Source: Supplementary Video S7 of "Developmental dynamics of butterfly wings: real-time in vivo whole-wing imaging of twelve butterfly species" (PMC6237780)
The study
The authors film whole wings in living pupae of twelve butterfly species by time-lapse photography, to document how wing tissue and colour patterns develop before the adult emerges.

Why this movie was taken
It records the colouration stage in one individual of the plain tiger, Danaus chrysippus, a species with distinct black and red (orange) wing areas, suitable for watching colour boundaries. Another individual is shown in a separate movie. The pupa is intact: no forewing-lift operation was done, and the dorsal forewing is seen through the transparent cuticle. There is no stain or fluorescent marker; colours are natural, photographed with a digital single-lens reflex camera and close-up lenses. Single panel. One still was taken every 1 min, starting about 173 h after pupation. The movie plays at 29.97 frames per second and many frames are repeats, so frame number does not equal minutes. No clock or scale bar is visible in the two frames checked, and no scale is stated.

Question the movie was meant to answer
Where and when do the different colours appear on the dorsal forewing, and how do the coloured areas change over time?

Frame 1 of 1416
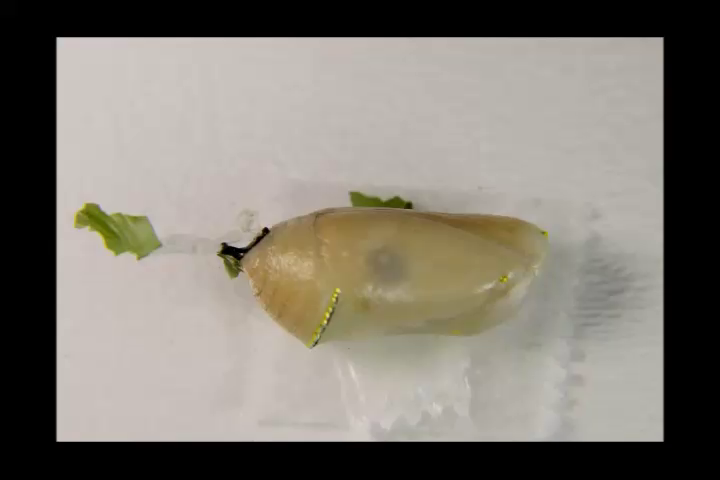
The pupa of this plain tiger is close to adulthood, and its forewing is still pale, with no orange field or black tip. The adult pattern is nevertheless just detectable: a slightly paler subapical band and a pale spot stand out against a faintly warmer wing tip. The pupa lies on its side against a pale support, with the cremaster at the abdominal end attached to silk and leaf scraps. The forewing lies against the flank as a broad sheet under transparent cuticle, beside the narrower, tanner strip of legs, antennae and mouthparts. The metallic spots, including the beaded row across the abdomen, belong to the pupal cuticle, not the wing pattern.

The wing is a two-layered epithelium, and each scale is the flattened, chitinous outgrowth of one cell. Position along the wing sets each scale cell's fate earlier; the cell later fills its scale with pigment and dies. In Heliconius, orange-red ommochromes appear before black melanin (PMC3443447), and the monarch's orange is made of ommochromes (PMC9780745). The movie tests where and when each colour appears here, and whether its boundaries then move.

At about 173 h, the cloudy cream probably reflects light scattered by formed but barely pigmented scales. Band scales may already be more opaque, while future black scales let the warm body show through; single scales are not resolved. The soft grey disc mid-wing is probably a lens reflection, so I don't count it as early melanin.

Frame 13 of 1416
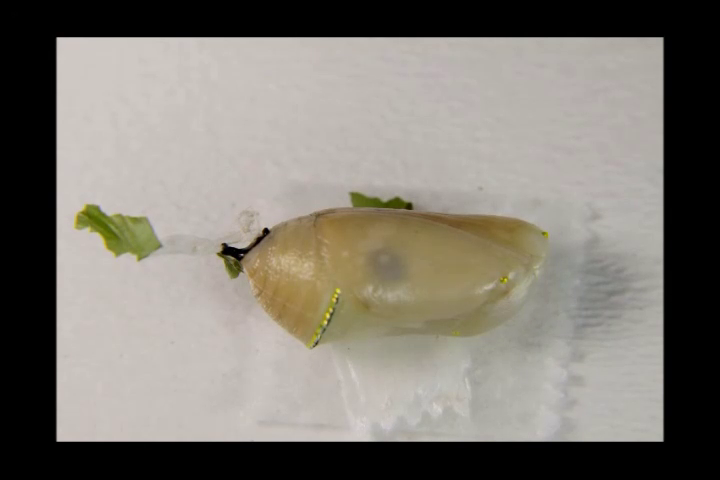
The forewing has not visibly begun to colour. Its scale-bearing surface keeps the same pale cream, with the faint subapical band and the slightly warm outer end as before, and with no orange field and no blackening at the tip or margin. The slight differences in sheen and sharpness along the wing's rear edge are no larger than image noise, so I don't read them as pigment or movement.

With one still per minute and many repeated frames, this interval covers at most about 12 minutes. In other butterflies, scale pigments build up over hours as the cells make or take up precursors and deposit the finished pigment, so a steady wing cannot tell us whether that chemistry has already started below visible levels. It does give a stable baseline for judging later colour.

The grey mid-wing disc is also unchanged. That fits a reflection, but in a still pupa it does not rule out a fixed mark.

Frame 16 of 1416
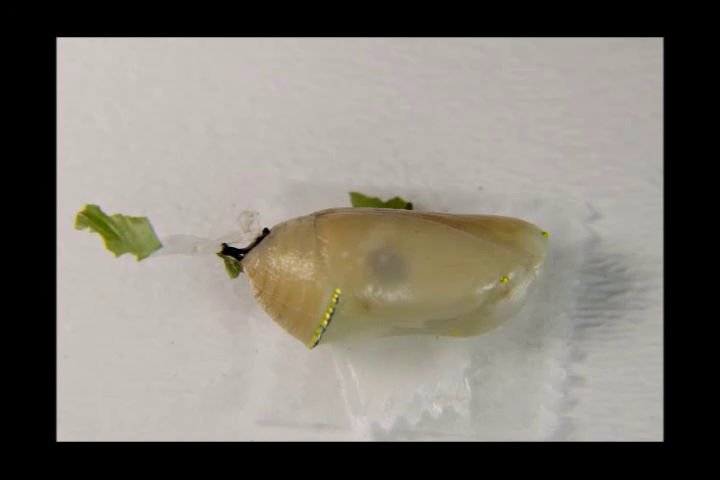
The scale cells still show no visible colouring. The forewing has neither a spreading orange field nor a blackening tip, and the faint subapical band neither strengthens nor fades. At one still per minute, this interval spans no more than about three minutes, too short to expect visible pigment build-up if it takes hours, as in other butterflies.

The wing is slightly warmer toward its outer end, beside the abdomen, as it was before. The tint blends into the tan of the abdomen, so it is probably body tissue showing through still translucent scales rather than early ommochrome. The paler band across it fits that, because more opaque scales would hide the body. The slight shifts in tone and smoothness since the last frame are within brightness flicker and compression noise. A real onset of pigment should persist and deepen.

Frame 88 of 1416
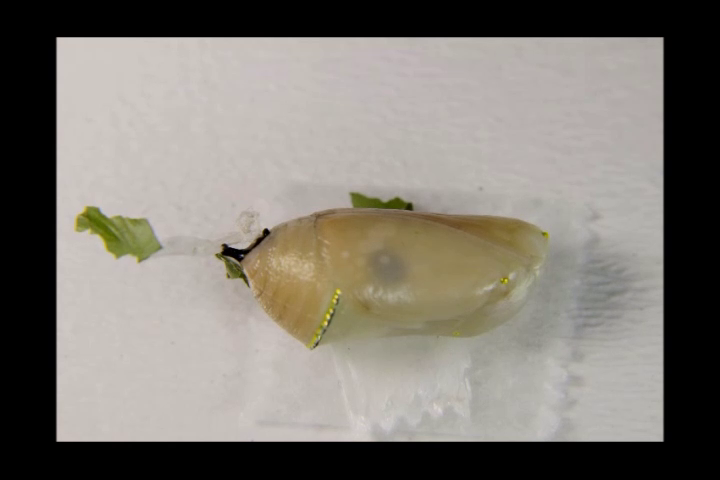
The forewing scale cells have still made no visible pigment. The wing stays pale cream, with no orange field and no blackening at the tip or margin. The faint subapical band keeps its place and becomes at most marginally clearer. The warmth near the outer end barely changes, which weakens any reading of it as early ommochrome and fits body tissue showing through.

Real time has passed: the scrap of leaf at the cremaster gradually changes shape, probably curling as it loses water, while the pupa holds its position. At one still per minute with repeats, the interval is at most about 72 minutes. The scale cells may already be taking up pigment precursors or making enzymes, but this view would not show that. The nearly steady wing therefore puts the onset of visible colour later than this point, without telling us when the chemistry begins.

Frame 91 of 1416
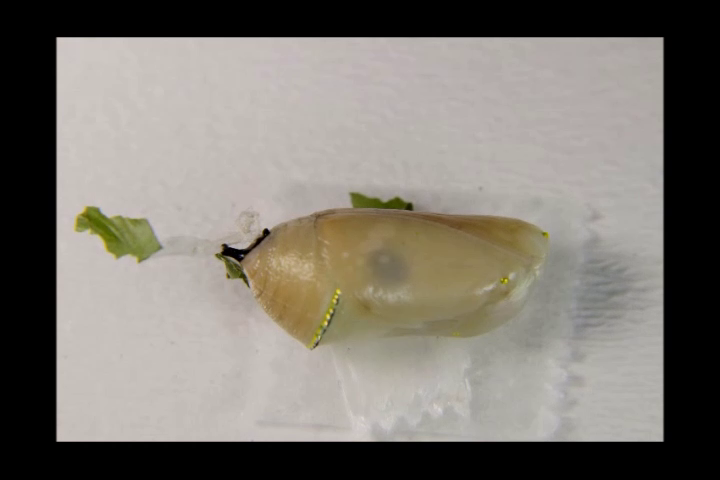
The forewing's scale cells show no new pigment in this interval. The wing keeps its pale cream, with the faint subapical band unchanged, and no orange patch or dark margin has appeared. The strip of legs, antennae and mouthparts and the head end also hold their tone and position, so neither pigmentation nor body movement is detectable. The slight loss of fine texture is compression, not a change in the scales.

At most three minutes have passed, so this says little about whether the scale cells have begun loading ommochrome precursors or making melanin enzymes. It only extends the uncoloured baseline by a few minutes.

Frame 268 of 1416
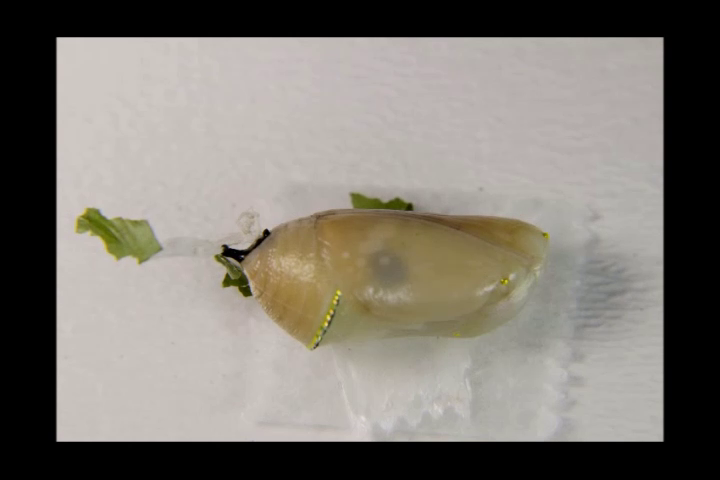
The scale cells remain without strong pigment, but the forewing is changing slowly. The wing dims a little from base to tip while the support stays equally bright, and the future black tip becomes slightly darker and warmer. The subapical band and the pale spots therefore stand out more clearly. No orange field or black streak has appeared, and the future orange area has not become yellower.

A translucent wing over a slowly darkening body could dim like this, since the abdomen also dims slightly. Future black scales could also be gaining a trace of pigment, or letting more of the body show through as they mature. Either way, the adult pattern shows as differences in opacity before any strong colour.

At one still per minute with repeats, this interval covers at most about three hours, so the scale cells have not entered a rapid phase of pigment deposition. The abdomen and wing hold their positions, with no sign of movement toward emergence. Only the leaf scrap at the cremaster spreads outward, mostly early in the interval, probably from drying.

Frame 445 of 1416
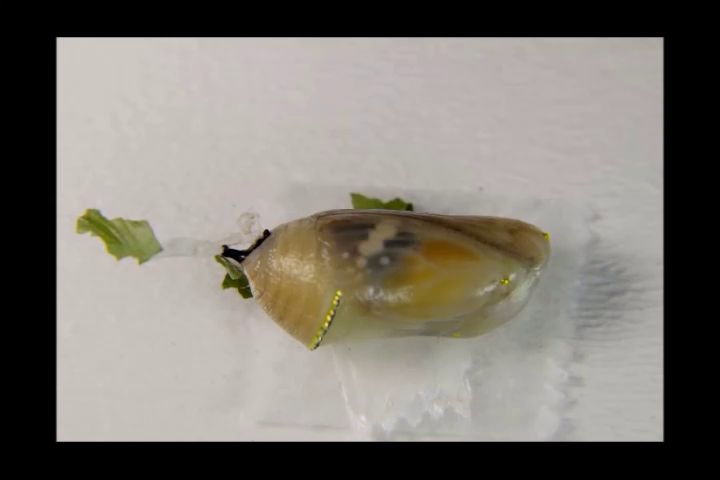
The forewing's scale cells have entered visible pigmentation, in separate domains rather than as one spreading front. Faint orange appears first, at about frame 391-400, nearly together in the discal cell and the compartments behind it. The tip starts to darken faster at about frame 406, and the area just inside the subapical band follows. Both colours then deepen quickly as the tip blackens in streaks between paler veins. The band and small spots stay pale, and the wing base is still largely cream.

Orange leading black fits ommochrome-type pigment preceding melanin, as in Heliconius (PMC3443447), though the lead here is only about ten frames. The domains match the pale band and darker tip that were faintly visible before, so their edges were probably set earlier, as scale fates. The discal cell is deeper orange than the yellower compartments, perhaps because it also receives some early melanin.

The line along the costal edge of the wing, probably an antenna, also darkens around the same time, so adult cuticle is colouring too. At one still per minute with repeats, the rapid change takes at most about an hour unless stills were omitted.

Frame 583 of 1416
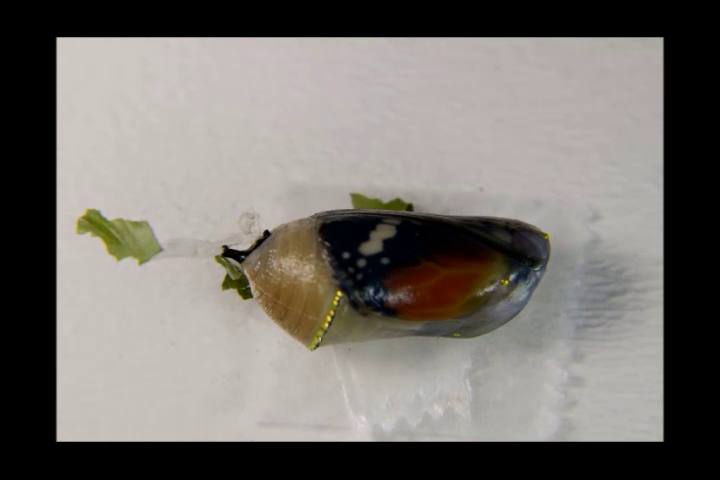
The forewing's scale cells carry pigmentation close to the adult pattern, with black filling in first and orange then deepening to red-brown. The black streaks at the tip merge across the paler veins by about frame 480 and the outer margin darkens, so scales over the veins probably melanise later than those between them. The subapical band and spots stay pale beside them and gain sharp edges, as expected if their scales make little pigment.

The discal cell then darkens after its orange has peaked, starting on the costal side and working back, so the visible edge of the orange retreats. The rear part of the cell is very dark red rather than black. Costal scales may melanise late or add melanin over earlier orange pigment, but darkening tissue beneath a translucent wing would look similar.

The wing base still lags, with a yellowish edge to the orange. The head and appendage strip also darken, and the abdomen begins to brown near the end, so the colouring goes beyond the wings, probably as adult cuticle tans.

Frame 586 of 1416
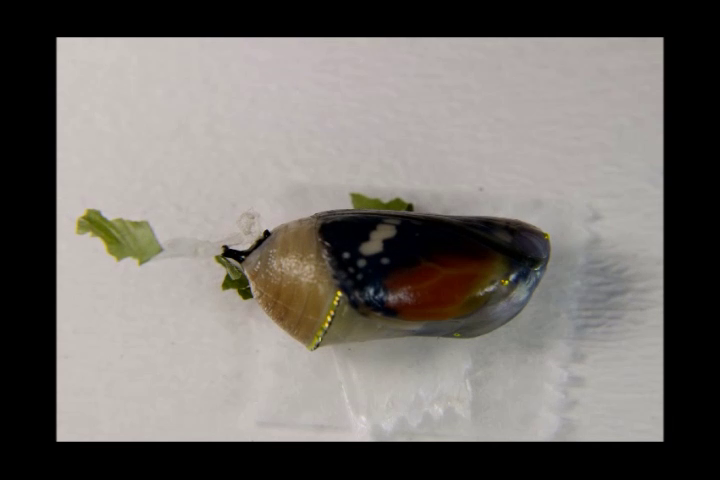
The scale cells show no clear pattern change over this very short interval. The edge of the black area across the discal cell stays in place, and the subapical band and small spots keep their outlines, so melanin is not visibly spreading into pale or orange scales here. The orange field looks slightly deeper, but the abdomen and support dim as well, so lighting or exposure probably explains most of this, and I don't count it as new pigment.

The veins crossing the orange field remain paler and yellower than the compartments between them, and the wing base is still yellowish. Those areas have probably not finished colouring, although thin scale cover over the veins could look the same. The black boundary that moved earlier may have settled or may only be too slow to follow over so few stills.

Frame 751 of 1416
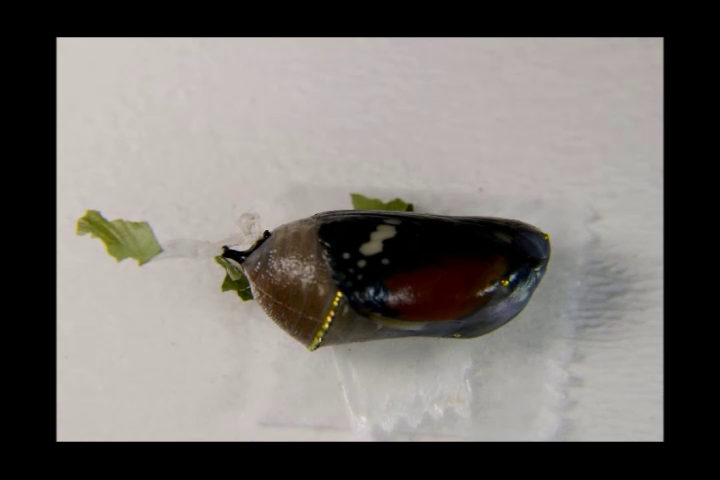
The scale cells are completing their pigmentation within a pattern that is already laid out. The orange field deepens gradually to dark red-brown, its yellow veins lose their contrast, and the base becomes much darker and redder, leaving only a thin yellowish rim. This supports late colouring there over thin scale cover as the reason the veins looked pale. The rear of the discal cell sinks from dark red to nearly black, so the visible orange narrows a little more on its costal side. The subapical band and spots keep their outlines, so neighbouring melanin is not invading them.

The abdomen now darkens strongly, turning steadily from tan to brown while the support stays about equally bright. Adult cuticle or body scales are probably darkening beneath the pupal case. The unpigmented band also dims slightly, so some of the wing's deepening probably comes from darker tissue behind it rather than from its own pigment.

A cream strip also emerges along the wing's rear edge, perhaps hindwing or body tissue seen through the clearing cuticle.

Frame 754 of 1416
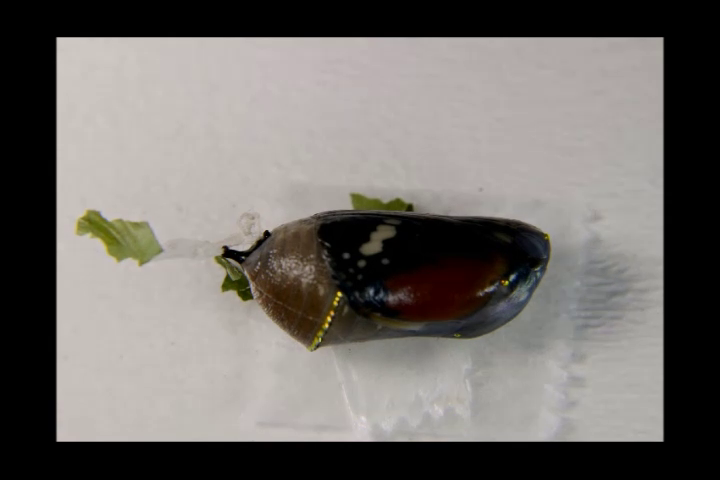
The scale cells show no detectable change in this interval. Black still surrounds the dark red-brown field with the same edge, and the subapical band and small spots keep their shapes and paleness, so no melanin is visibly spreading into neighbouring scales. At most about three minutes have passed if stills are one minute apart, too little to tell whether pigment deposition has finished or is only slow.

The faint yellowish rim remains where the red-brown field meets the darker wing base. Scales there may still be finishing their pigment.

The abdomen keeps its brown tone and the cream strip along the wing's rear edge neither widens nor shifts. The pupal case is unbroken and the body is still, with no visible sign that emergence has begun.

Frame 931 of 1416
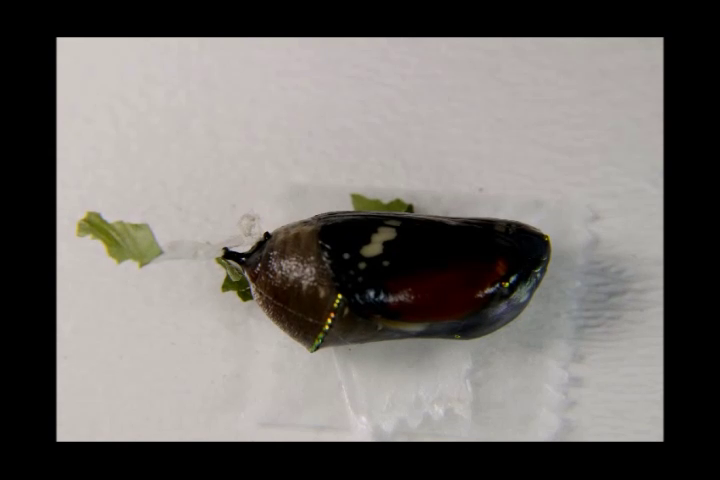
The wing's scale cells appear to have nearly finished colouring, and the pupa is now changing mainly around them. The red-brown field darkens slowly but keeps its place, and the abdomen darkens with it, probably as adult cuticle or scales pigment beneath the pupal case. The subapical band and spots keep their shapes, yet they dim too. Because those scales hold little pigment, their dimming suggests that light is being lost behind or around the wing, so much of the deepening red need not be new ommochrome.

A small, brighter orange patch appears abruptly at the wing base at about frame 853 and then persists. New ommochrome is unlikely to brighten one spot within a few stills, so the patch probably marks a local change in contact between case and wing, or a shift of the tissue beneath. The appendage strip also brightens gradually after this, perhaps as its surface separates from the case. The beaded row turns from uniform gold toward mixed red and green. Structural gold shifts colour when layer spacing changes, so the pupal cuticle may be losing water, though viewing angle matters too. The case remains closed.

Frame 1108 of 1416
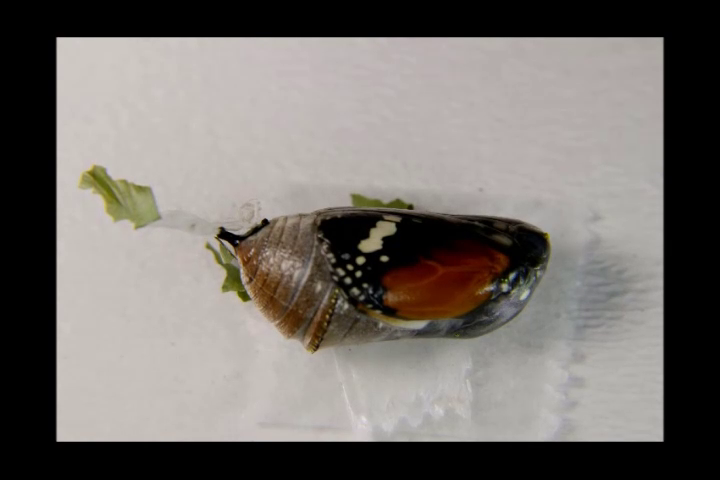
The pupa is probably preparing to emerge: the fluid between pupal case and adult seems to be withdrawn and replaced by air, which changes the wing's colour without new pigment. Little changes until about frame 1045. Then the bright basal patch spreads, white marginal spots show and the subapical band brightens, the red-brown field quickly turns orange with visible veins, and the abdomen goes from brown to grey and orange-tan last. Scales surrounded by fluid scatter little light; in air they scatter strongly, so orange brightens and unpigmented white stands out.

The tip stays black, but dark orange-red reappears over much of the rear of the discal cell, which had looked nearly black. The earlier retreat of the orange was therefore partly optical, from wetting or darker tissue behind, and not all added melanin.

The abdomen also lengthens, mostly at frames 1070-1090, as its segments separate and pale bands open between them, tilting the cremaster and its leaf scrap. In other butterflies, this stretching and air-filling precede emergence. The beaded row loses its metallic shine, consistent with its cuticle drying. The case is still closed.

I earlier read the deep red-brown mostly as pigment, but wetting probably contributed, and the bright basal patch was probably the first area to gain air.

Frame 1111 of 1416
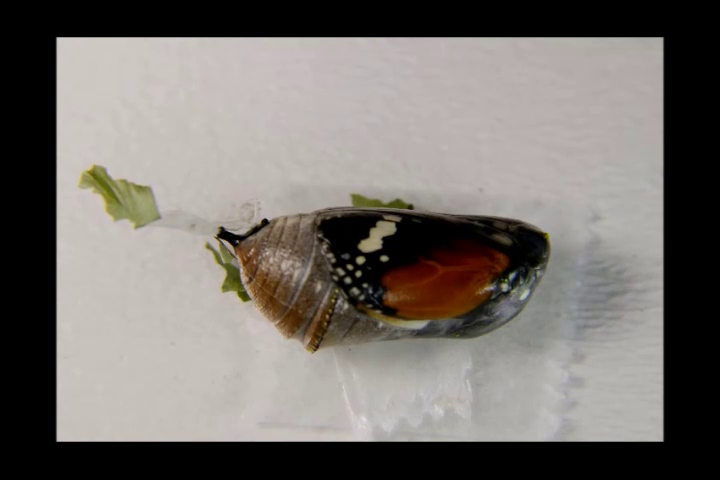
The butterfly shows no detectable change in this interval: it remains inside a closed pupal case, apparently in the air-filled state that precedes emergence. The orange field keeps its brightness and visible veins, and the white band and spots keep their outlines. The abdominal segments stay separated by the same pale bands without stretching further. At most about three minutes have passed if stills are one minute apart, so the quick brightening has slowed or paused, but I can't say it has finished.

The forewing's colour edges differ in kind. White spots meet black sharply, as expected if neighbouring scale cells took discrete fates, whereas orange darkens gradually toward the costal black. That gradient fits scales mixing ommochrome-type pigment with increasing melanin, and so supports the earlier idea of melanin being added over orange. Incomplete drying on the costal side could also deepen the red there, and single scales are not resolved to separate the two.

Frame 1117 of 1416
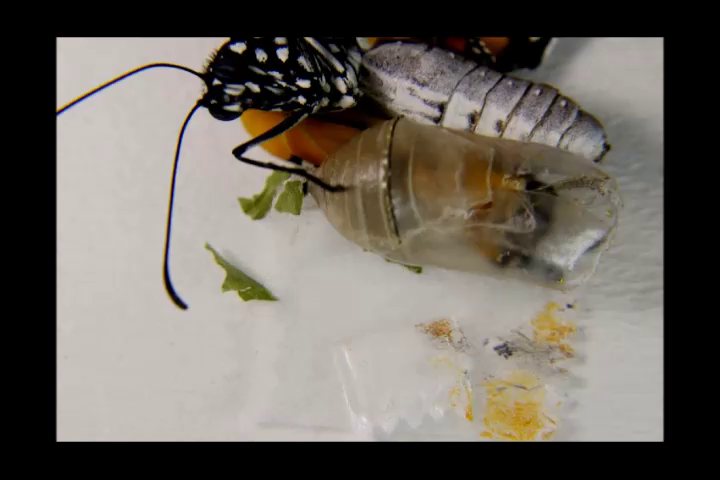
The butterfly has emerged. It first pushes its head, thorax and legs out through the head end of the case while the wing tips and abdomen are still partly inside. It then pulls free, turns round and grips the case near the cremaster with one of its walking legs; in nymphalid butterflies the forelegs are reduced and only the middle and hind pairs are used for walking (PMC3281478). Emergence probably relies on muscle contraction and body fluid pressed forward by the abdomen to split the case; the split itself falls between stills. Emergence this soon supports reading the earlier brightening and abdominal stretching as preparation.

The empty case is translucent and nearly colourless, so the orange, black and white belonged to the adult, while the beaded row stays with the case, its gold gone. The forewing tip, still small inside the case, already carries its white band and spots, and the hindwing its black, white-spotted border. How far the wings have expanded can't be judged once the butterfly is free, because they are partly hidden or out of view.

Orange and dark deposits left on the adhesive support are probably scales pulled off the wet wings, or meconium, the pupal waste voided after emergence.

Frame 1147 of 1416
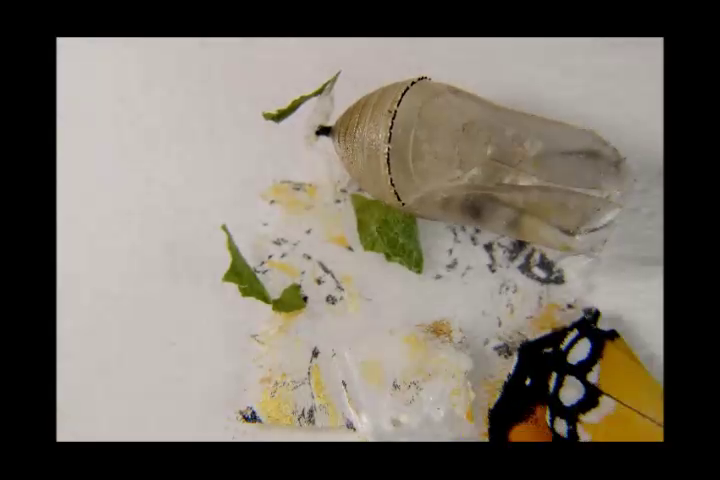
The butterfly is expanding its wings while it walks. Just after leaving the case, one hindwing is already longer than the whole forewing was in the pupa, but it is limp and rolled over on itself. Within about three frames broad wings with straight, dark veins stand almost flat. In other butterflies, abdominal pumping forces haemolymph into the veins to unfold the wings, which then stiffen; here the abdomen lies between the wings, but pumping itself is not resolved. The expansion takes at most about 10 minutes if stills are one minute apart.

The same hindwing carries a black, pale-centred patch along a vein. In Danaus, such a scent patch on a hindwing vein is found only in males (PMC10889466), so this is probably a male.

The butterfly moves out of view, and the empty case ends up shifted and rotated, probably dragged as it climbs away. A dark edge, then part of a wing, returns at the end. One side of the outline is angular, so a fold may remain. White spots stay sharply bounded by black, as expected if expansion stretches the membrane without altering scale colours.

The uncovered adhesive bears orange and black patches, some in a vein-like network with pale gaps resembling the wing border, so they are probably scales pulled off. The beaded row is now plainly black.

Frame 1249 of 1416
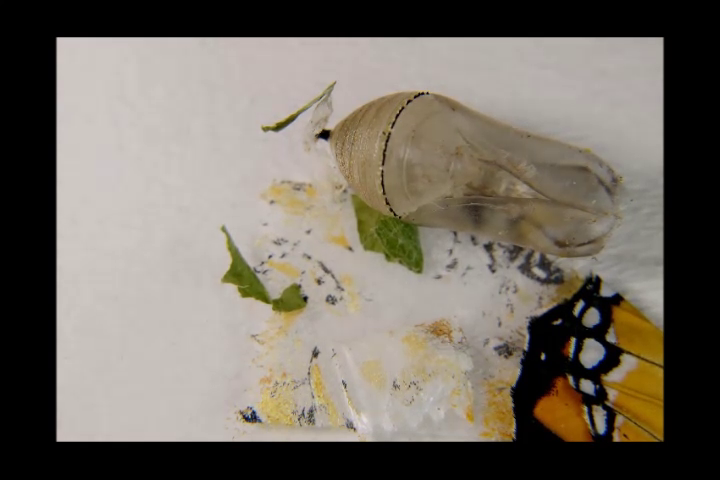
The butterfly has come to rest, probably letting its wings stiffen. The wings shift a little further into view early in the interval, then hold almost the same position. In other butterflies, expanded wings harden as their cuticle is cross-linked and haemolymph is drawn back from the membrane, but stiffness cannot be judged here. A wing caught on adhesive could also stay this still, and with the body out of view I can't tell whether the animal is resting or held.

A yellow-olive stain now spreads on the support beside the wing margin, where the surface was clean when the wing arrived. It deepens gradually over many stills while the wing stays put. This fits a fluid soaking in, probably meconium, better than scales rubbed off at one moment; haemolymph from a damaged edge is also possible.

The colour pattern is stable. White spots remain sharply bounded by black, and the yellower wing surface keeps its dark veins. The deeper orange area appears larger because the wings moved, not because pigment was added. This fits finished, dead scales that can be lost but not recoloured.

The outer edge looks angular and notched; overlap, a fold, damage or incomplete expansion could explain it.

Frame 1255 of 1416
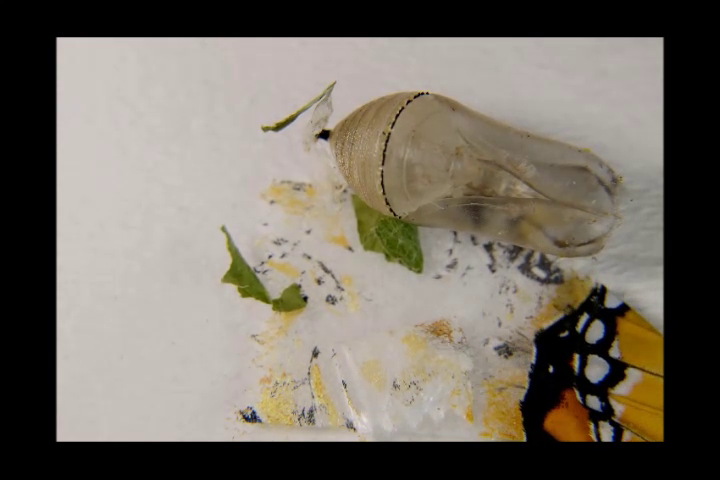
The butterfly is still making small movements, probably shifting its stance or its wings. The visible wing area first slides away from the empty case, then comes partly back, within about six minutes at most if stills are one minute apart. That reversal weakens my idea at frame 1249 that adhesive was holding the wing fast, though the hidden body could still be partly caught.

The overlapping wing surfaces travel nearly together, and the notched outline keeps its shape. This fits wings already firm enough to move as sheets, but a small whole-body shift would look the same. The fixed outline also makes a brief fold less likely than stable overlap, damage or incomplete expansion.

As the wing withdraws, it uncovers more of the yellow-orange stain, which extends beneath its margin, then partly covers it again. That part of the support was clean before the wing settled there, so fluid spread under it during the rest. This makes meconium, or possibly haemolymph, more likely than scales shed at emergence. The wing pattern itself stays unchanged, with white still sharply bounded by black.

